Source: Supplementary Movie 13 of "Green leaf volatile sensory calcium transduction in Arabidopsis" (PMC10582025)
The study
The authors expose Arabidopsis plants to volatiles emitted by damaged plants, or to single purified volatiles, and image cytosolic calcium in the leaves. They use the calcium sensor GCaMP3 under different tissue-specific promoters to compare leaf cell types.

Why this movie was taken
It is one of a set of cellular-level recordings, each from a line with GCaMP3 in a different leaf tissue. Here the RBCS1A promoter drives GCaMP3 (green, brighter when cytosolic calcium rises) in mesophyll cells. Leaf 1 of an approximately two-week-old plant is exposed to (Z)-3-hexenal (Z-3-HAL), a six-carbon green leaf volatile aldehyde. Single panel, upright confocal microscope, 488 nm excitation, 510–560 nm detection. The printed clock runs from 0 to 190 s over 184 frames. Whether 0 s is exactly the moment of Z-3-HAL application is not stated for this movie, nor is the dose. No scale bar is visible in the frames supplied.

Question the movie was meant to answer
Does cytosolic calcium in mesophyll cells change during exposure to Z-3-HAL, and if so, when and where in the field?

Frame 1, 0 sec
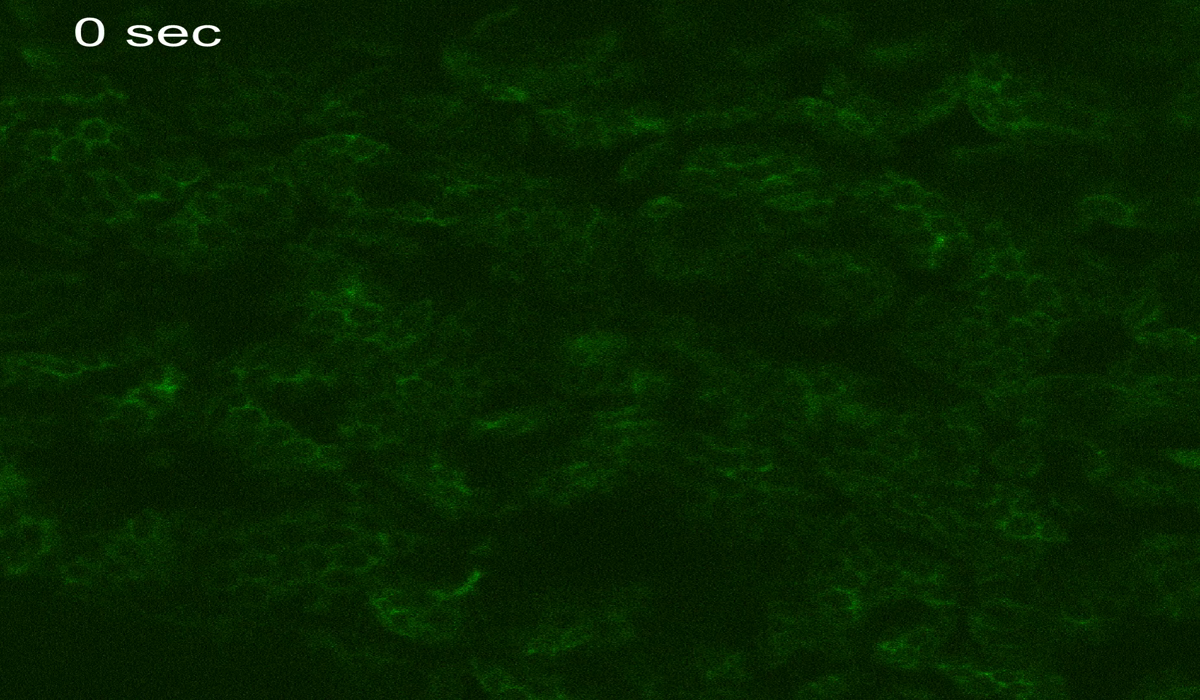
The mesophyll is the leaf's photosynthetic tissue, and each of its cells keeps a thin layer of cytosol squeezed between a large central vacuole and the wall, crowded with chloroplasts. GCaMP3 sits in that cytosol, so it outlines the chloroplasts: the small dark rounded gaps in the lacy, honeycomb-like rims are probably chloroplasts that exclude the sensor, while the larger dark areas could be vacuoles, air spaces or tissue out of focus.

In plant cells generally, pumps and exchangers hold resting cytosolic calcium near 100 nM, far below the levels in the wall and vacuole, so opening channels can raise it within seconds. Damaged leaves make Z-3-HAL from membrane fatty acids through lipoxygenase and hydroperoxide lyase. The vapour could reach the mesophyll through stomata and the connected air spaces, and the experiment asks whether these cells answer it with calcium.

Here the mesophyll looks close to rest. GCaMP3 is dim across the field, with no cell or cell group standing out as strongly activated. The few brighter strands and patches more likely reflect thicker cytosol, uneven expression or better focus than local calcium signals, though one frame cannot separate these. This frame serves as the working baseline, with the caveat that exposure may already have begun.

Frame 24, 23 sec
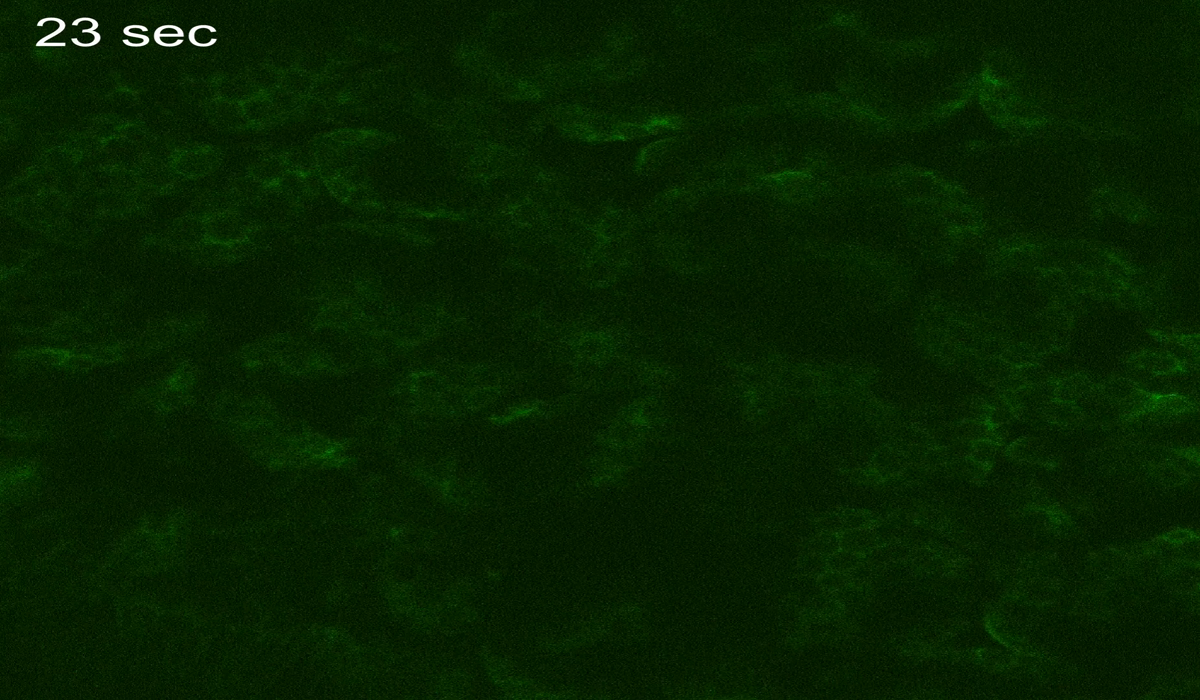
The mesophyll shows no convincing calcium rise in these 23 seconds. GCaMP3 stays dim, and if anything falls slightly across much of the tissue, whereas a field-wide calcium entry would brighten the cytosol of many cells while leaving their outlines in place.

For about the first 12 seconds the same cytosolic rims persist almost unchanged. Between about 15 and 23 seconds, several chloroplast-outlining meshes fade or blur while other rims and curved cell edges emerge. Losses and gains side by side, with changing outlines, fit the leaf tilting or sinking slightly so that the optical section cuts different depths of the cells. The cause of that movement is unknown; handling or changing turgor are guesses.

A few cells at the right-hand margin do become brighter after about 15 seconds. New rims appear with them, so refocusing is the simpler reading, but a small local calcium rise remains possible. The shift makes the first frame a poor cell-by-cell baseline for this moment.

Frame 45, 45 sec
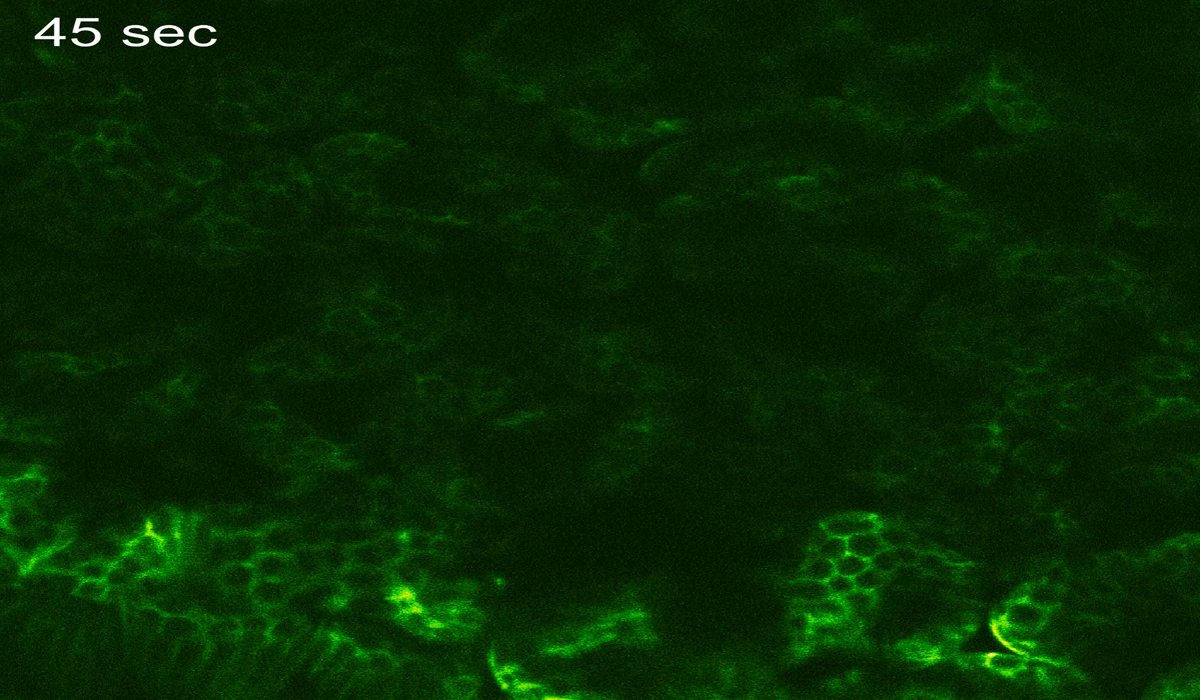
The mesophyll now mounts a clear cytosolic calcium rise, which starts locally and advances inward from one group of cells to the next. GCaMP3 first strengthens at the lower margin of the field between about 28 and 31 seconds, is bright along much of that edge by 35, and reaches cells deeper in the field by 41 to 45. Tissue beyond the front stays near baseline.

Just before and during this onset, from about 24 to 30 seconds, much of the mesophyll seen at the start comes back into focus, so the tissue's earlier sinking was partly temporary. The whole field recovers a little brightness with it, but only the lower margin keeps climbing, and there chloroplast-outlining meshes and a curved cell edge that were already faintly visible brighten in place, which calcium explains and refocusing does not. The right-margin cells flagged earlier dim again as the focus returns, so their brightening was probably not calcium.

Calcium probably enters the cytosol through channels in the plasma membrane, vacuole membrane or both; GCaMP3 cannot tell which. The ordered advance could track Z-3-HAL spreading through air spaces or a signal relayed between cells. Some of the earliest cells at the edge are already fading slightly, perhaps as pumps begin to clear calcium.

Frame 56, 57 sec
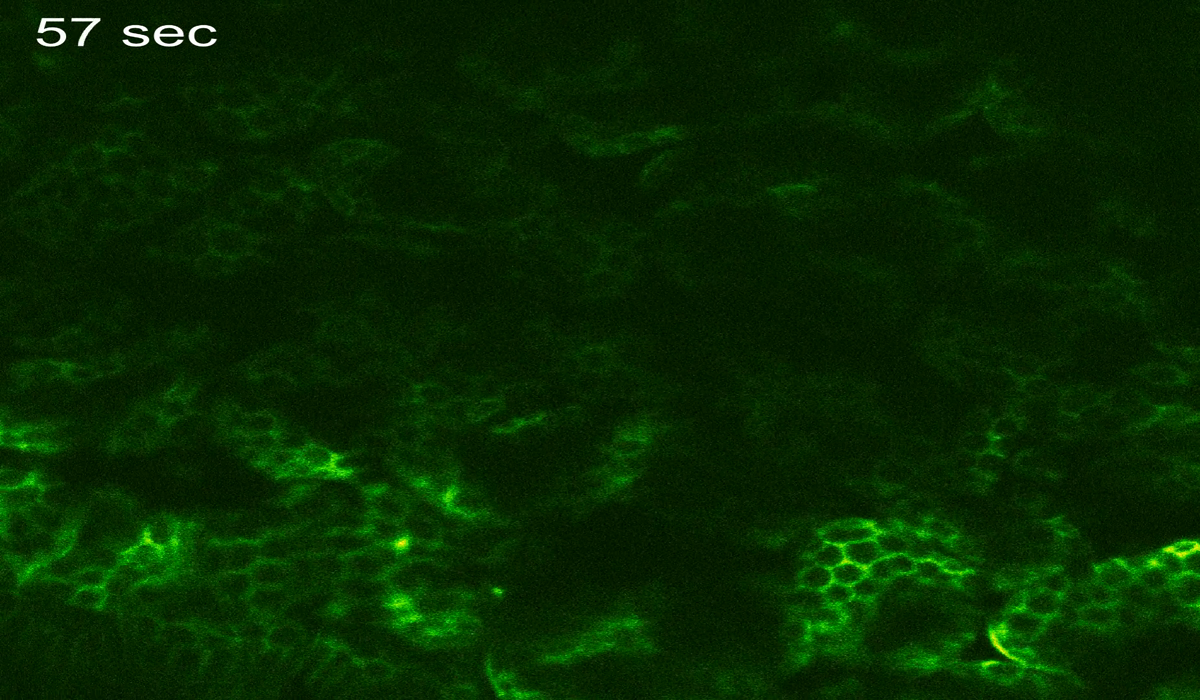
The calcium response keeps spreading inward, recruiting mesophyll cells that were still near rest at 45 seconds. On the left, GCaMP3 strengthens in patches just beyond the earlier front from about 49 seconds, and a separate patch nearer the middle follows by 55 to 57. At lower right, a curved row of chloroplast outlines brightens steadily, most strongly toward the margin, while the neighbouring mesh stays bright and gains rims on its inner side. Much of this happens within outlines already present, so calcium explains it better than focus drift alone. The upper half remains near baseline.

Behind the front, several cells along the lower edge dim, which extends the hint of recovery, though slight focus drift could contribute. Staggered onset and decline suggest that each cell makes its own transient, with calcium probably then pumped back out or into the vacuole. The patchy advance could reflect uneven vapour access through air spaces, differing sensitivity or cell-to-cell relay; these frames cannot separate them.

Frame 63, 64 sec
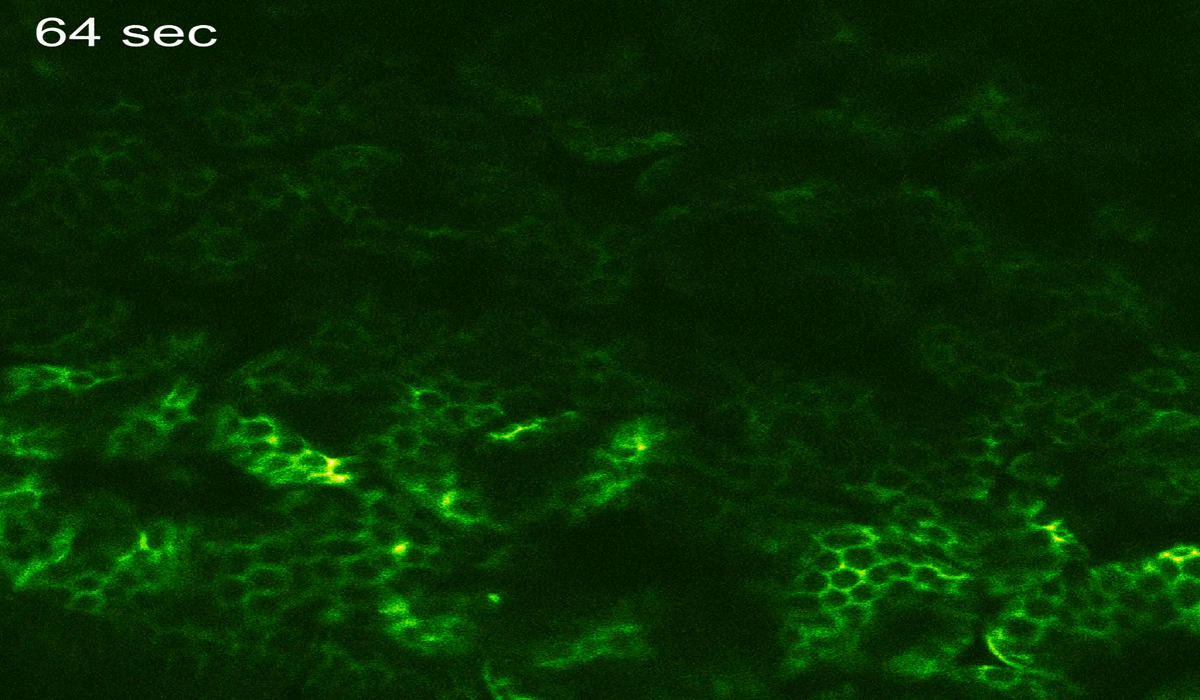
The calcium wave moves another step inward, and the cells it recruited last are now the most active. On the left, the patches just beyond the old front brighten gradually from 57 to 64 seconds within outlines already there. The patch nearer the middle and a thin strand of cytosol beside it rise too, and a mesh around neighbouring chloroplasts becomes clear. At lower right, GCaMP3 strengthens inward of the curved chloroplast row, which itself stops rising and dims slightly.

The lowest edge keeps fading, so the response looks increasingly like a moving band, with calcium probably being cleared behind it. GCaMP3 generally responds within about a second, so the slower rise here probably reflects sustained calcium entry or release rather than sensor lag.

Separated groups on both sides light up over the same seconds. That fits vapour spreading through air spaces, but connections outside the focal plane could still carry a relay. The upper half shows no clear rise.

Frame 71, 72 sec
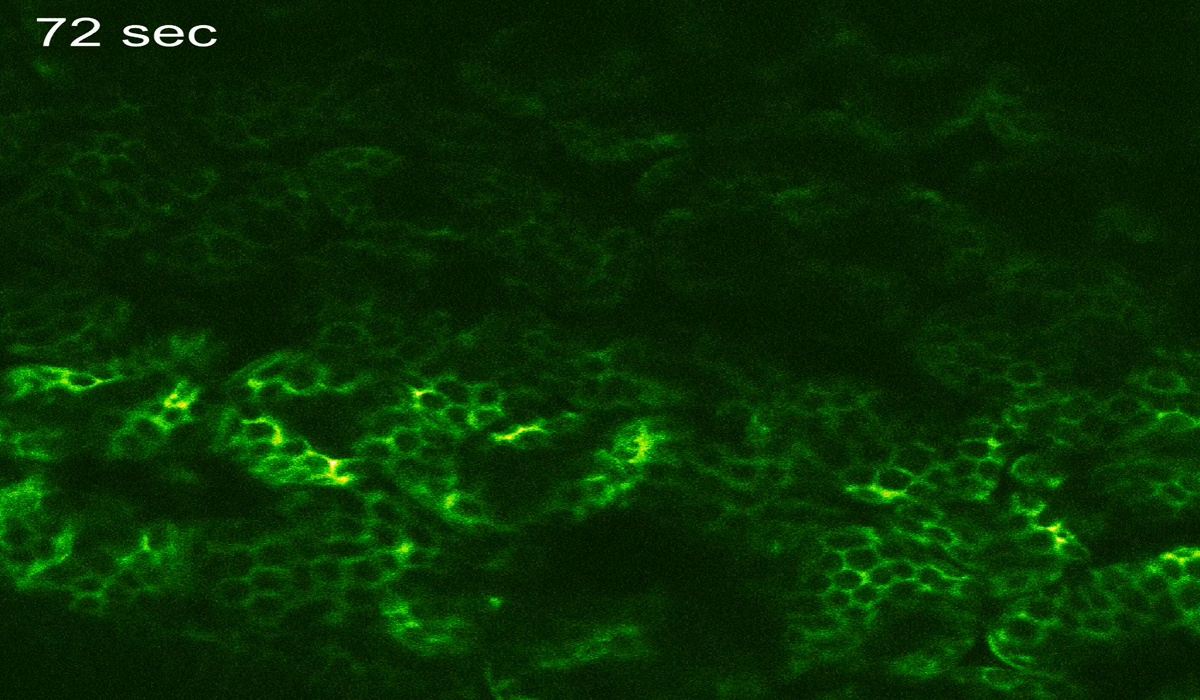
The calcium response recruits another tier of mesophyll cells and starts to close the gap between the left and right groups. On the left, a curved cell edge and a chloroplast-outlining mesh just inward of the brightest patch strengthen steadily from 64 to 72 seconds. At lower right, cells inward of the earlier honeycomb rise, with one cytosolic strip becoming especially bright from about 68 seconds. Faint meshes also emerge in the tissue between the groups, so the front now spans most of the field's width, though the upper half stays near baseline.

Behind it, the lower right honeycomb and lowest edge keep dimming, while the brightest left patch roughly holds its level. Cells at the left margin strengthen even though they lie behind the front, so the band is not uniform; onset or clearance probably differs between cells. A broad, uneven front fits vapour spreading through air spaces, but does not exclude relay between cells.

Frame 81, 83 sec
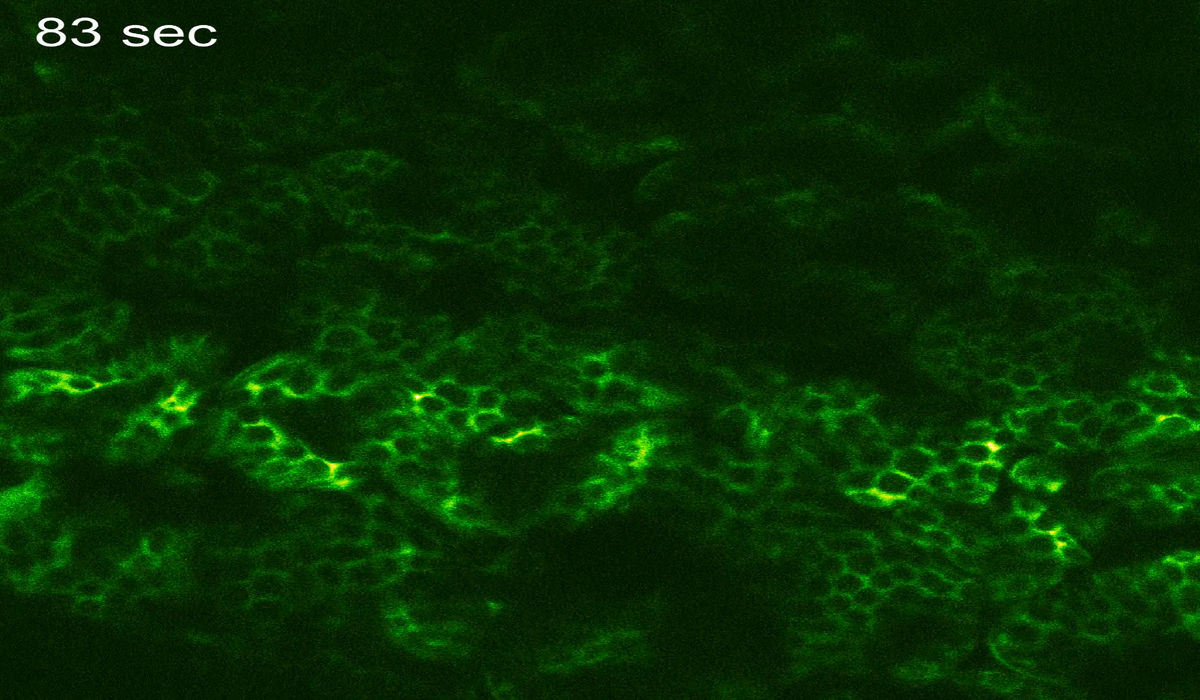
The calcium response now runs as a nearly continuous band across the mesophyll, rising on its inner side and decaying behind. In the former gap between the left and right groups, chloroplast-outlining meshes strengthen steadily from 72 to 83 seconds. At right, cells inward of the bright cytosolic strip and toward the margin also rise, while that strip and its neighbours stay high.

The lower right honeycomb fades gradually with its outlines still recognisable, so falling calcium explains this better than lost focus. Pumps and exchangers are probably outpacing entry there. Most of the late-rising cells near the lower left margin also dim, although one patch at the edge stays bright.

Farther inward, meshes in the upper left and toward the middle become slightly clearer by 81 to 83 seconds, perhaps the first recruitment of that half. The upper right remains near baseline. This uneven reach could reflect vapour access, sensitivity or relay; slight refocusing could also contribute to the faint upper changes.

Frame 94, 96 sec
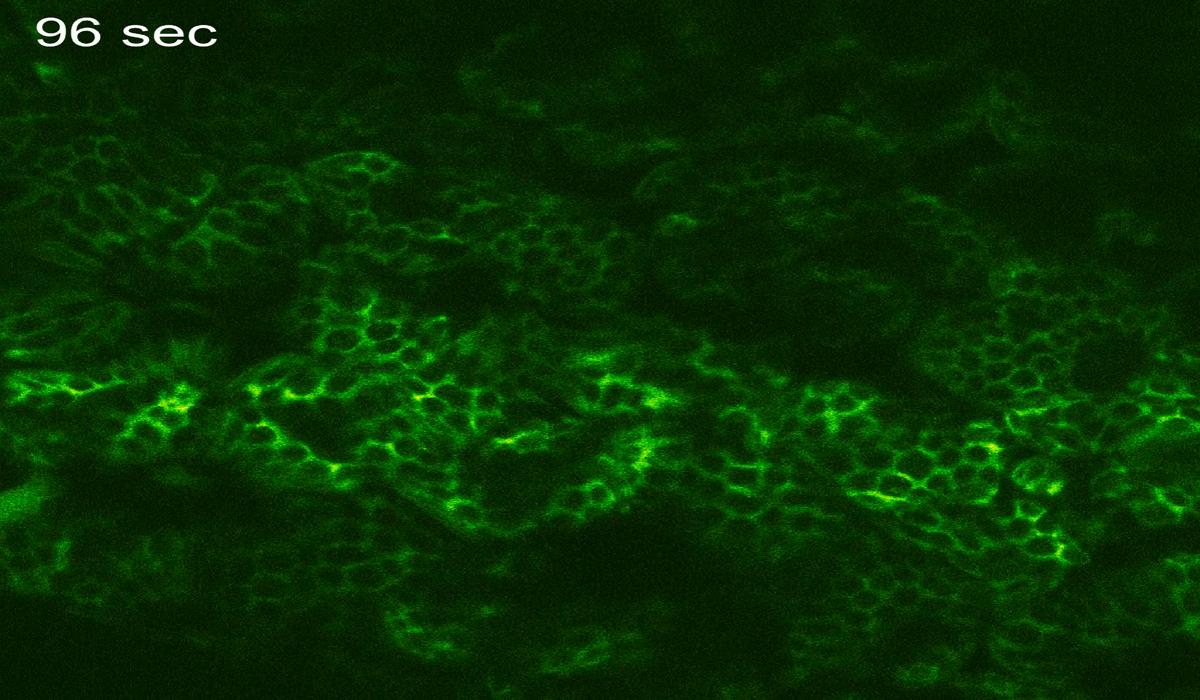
The calcium response now reaches the upper-left mesophyll, supporting the tentative recruitment noted at 83 seconds. GCaMP3 rises gradually there in branching cytosolic strands and an arched cell edge. Closer to the band, a cluster of chloroplast outlines left of centre strengthens from about 87 seconds, and the large mesh at right brightens over the same period. Some outlines also shift, so slight refocusing contributes, but gains across several separate groups at the advancing side fit calcium better.

Behind them, the lower-left cells and lower-right honeycomb fade further, and the persistently bright left-edge patch now dims too. The left patch recruited by 57 seconds, the brightest of the early band, is also well into recovery: it peaked near 65 seconds and has now lost more than half of its rise. The curved cell edge just inward of it and the cell cluster to its left, recruited only some seconds later, still sit close to their peaks. Neighbouring groups therefore hold their calcium for different times, so the balance between entry or release and clearance probably differs from cell to cell. The upper right shows only faint, uncertain gains, so the response still advances unevenly.

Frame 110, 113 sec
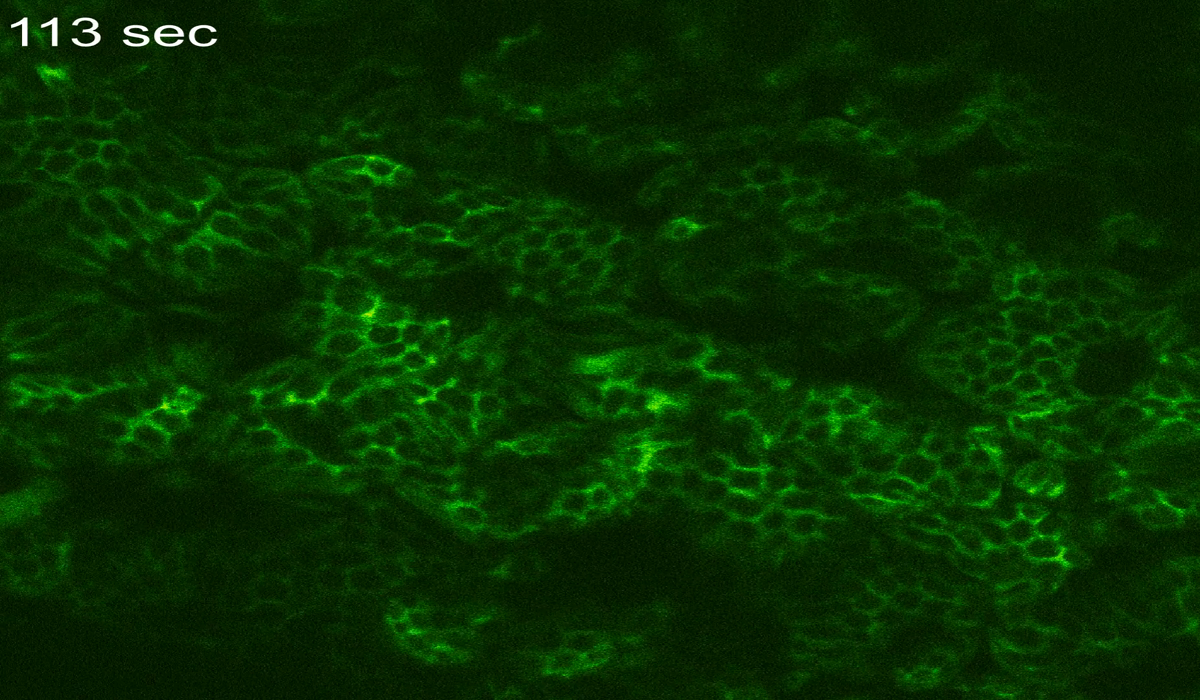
The calcium response crosses into the upper mesophyll while the older band starts to subside. GCaMP3 strengthens gradually in the chloroplast mesh left of centre, the large mesh at right and the upper-left cells. In the upper right, meshes and arched edges that were barely visible at 96 seconds become clearer by 113. Some rims also sharpen, so refocusing may contribute, but the slow gains across separate groups favour late recruitment.

In the band, the cell cluster and cytosolic strand near the left margin and the curved cell edge beside them, still high at 96 seconds, now dim in place, so clearance is probably overtaking calcium supply there too. Some central and inner cells stay high, making the decay as staggered as the onset.

The newly recruited cells are so far dimmer than the band was. They may still be rising, or they may receive less Z-3-HAL, carry less sensor or lie out of focus. Two patches near the lower edge, which responded early and had faded, stop fading and brighten a little while their neighbours stay dim. Their outlines are largely kept, so a second calcium rise is possible, but rims sharpen and widen, so a focus shift also contributes.

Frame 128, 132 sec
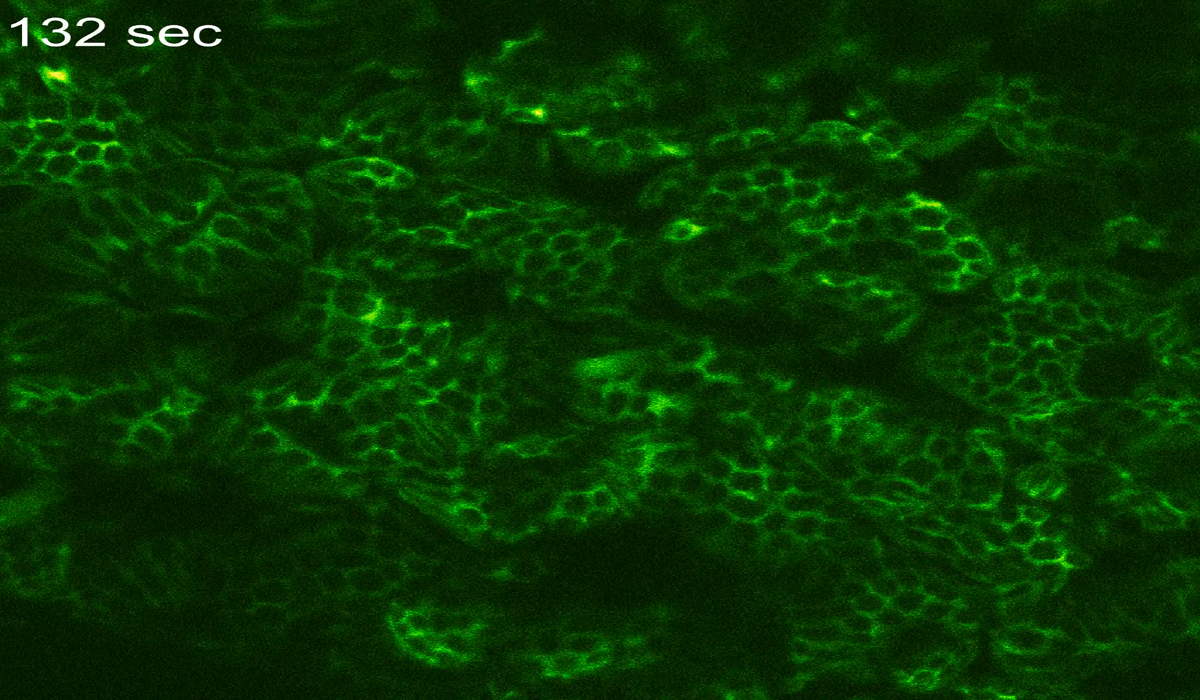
The calcium response now nears its peak in the upper mesophyll while the older band subsides. The chloroplast mesh along the right side of the large arched cell group brightens steeply from about 119 to 129 seconds, then nearly levels off. GCaMP3 also climbs in the upper-left honeycomb and in cells near the upper edge, and in the far upper-right corner chloroplast outlines only begin to brighten after about 124 seconds. Chloroplast outlines largely hold their positions, which favours calcium over refocusing. These cells were therefore probably still rising at 113 seconds, so their earlier dimness was at least partly due to timing.

Within the arched group, the left rim gains about half as much as the right, so activation stays uneven over short distances; local vapour access, sensor level or focus could cause this.

The left patch and much of the central band keep dimming slowly, consistent with clearance outpacing supply. Near the lower edge, the two patches brighten clearly for a second time, by now regaining well over half of their first rise, and part of the previously faded right honeycomb gains weakly. The outlines brighten mostly in place while cells far away in the upper tissue rise, which makes a second calcium rise plausible, although sharpening rims show that refocusing contributes.

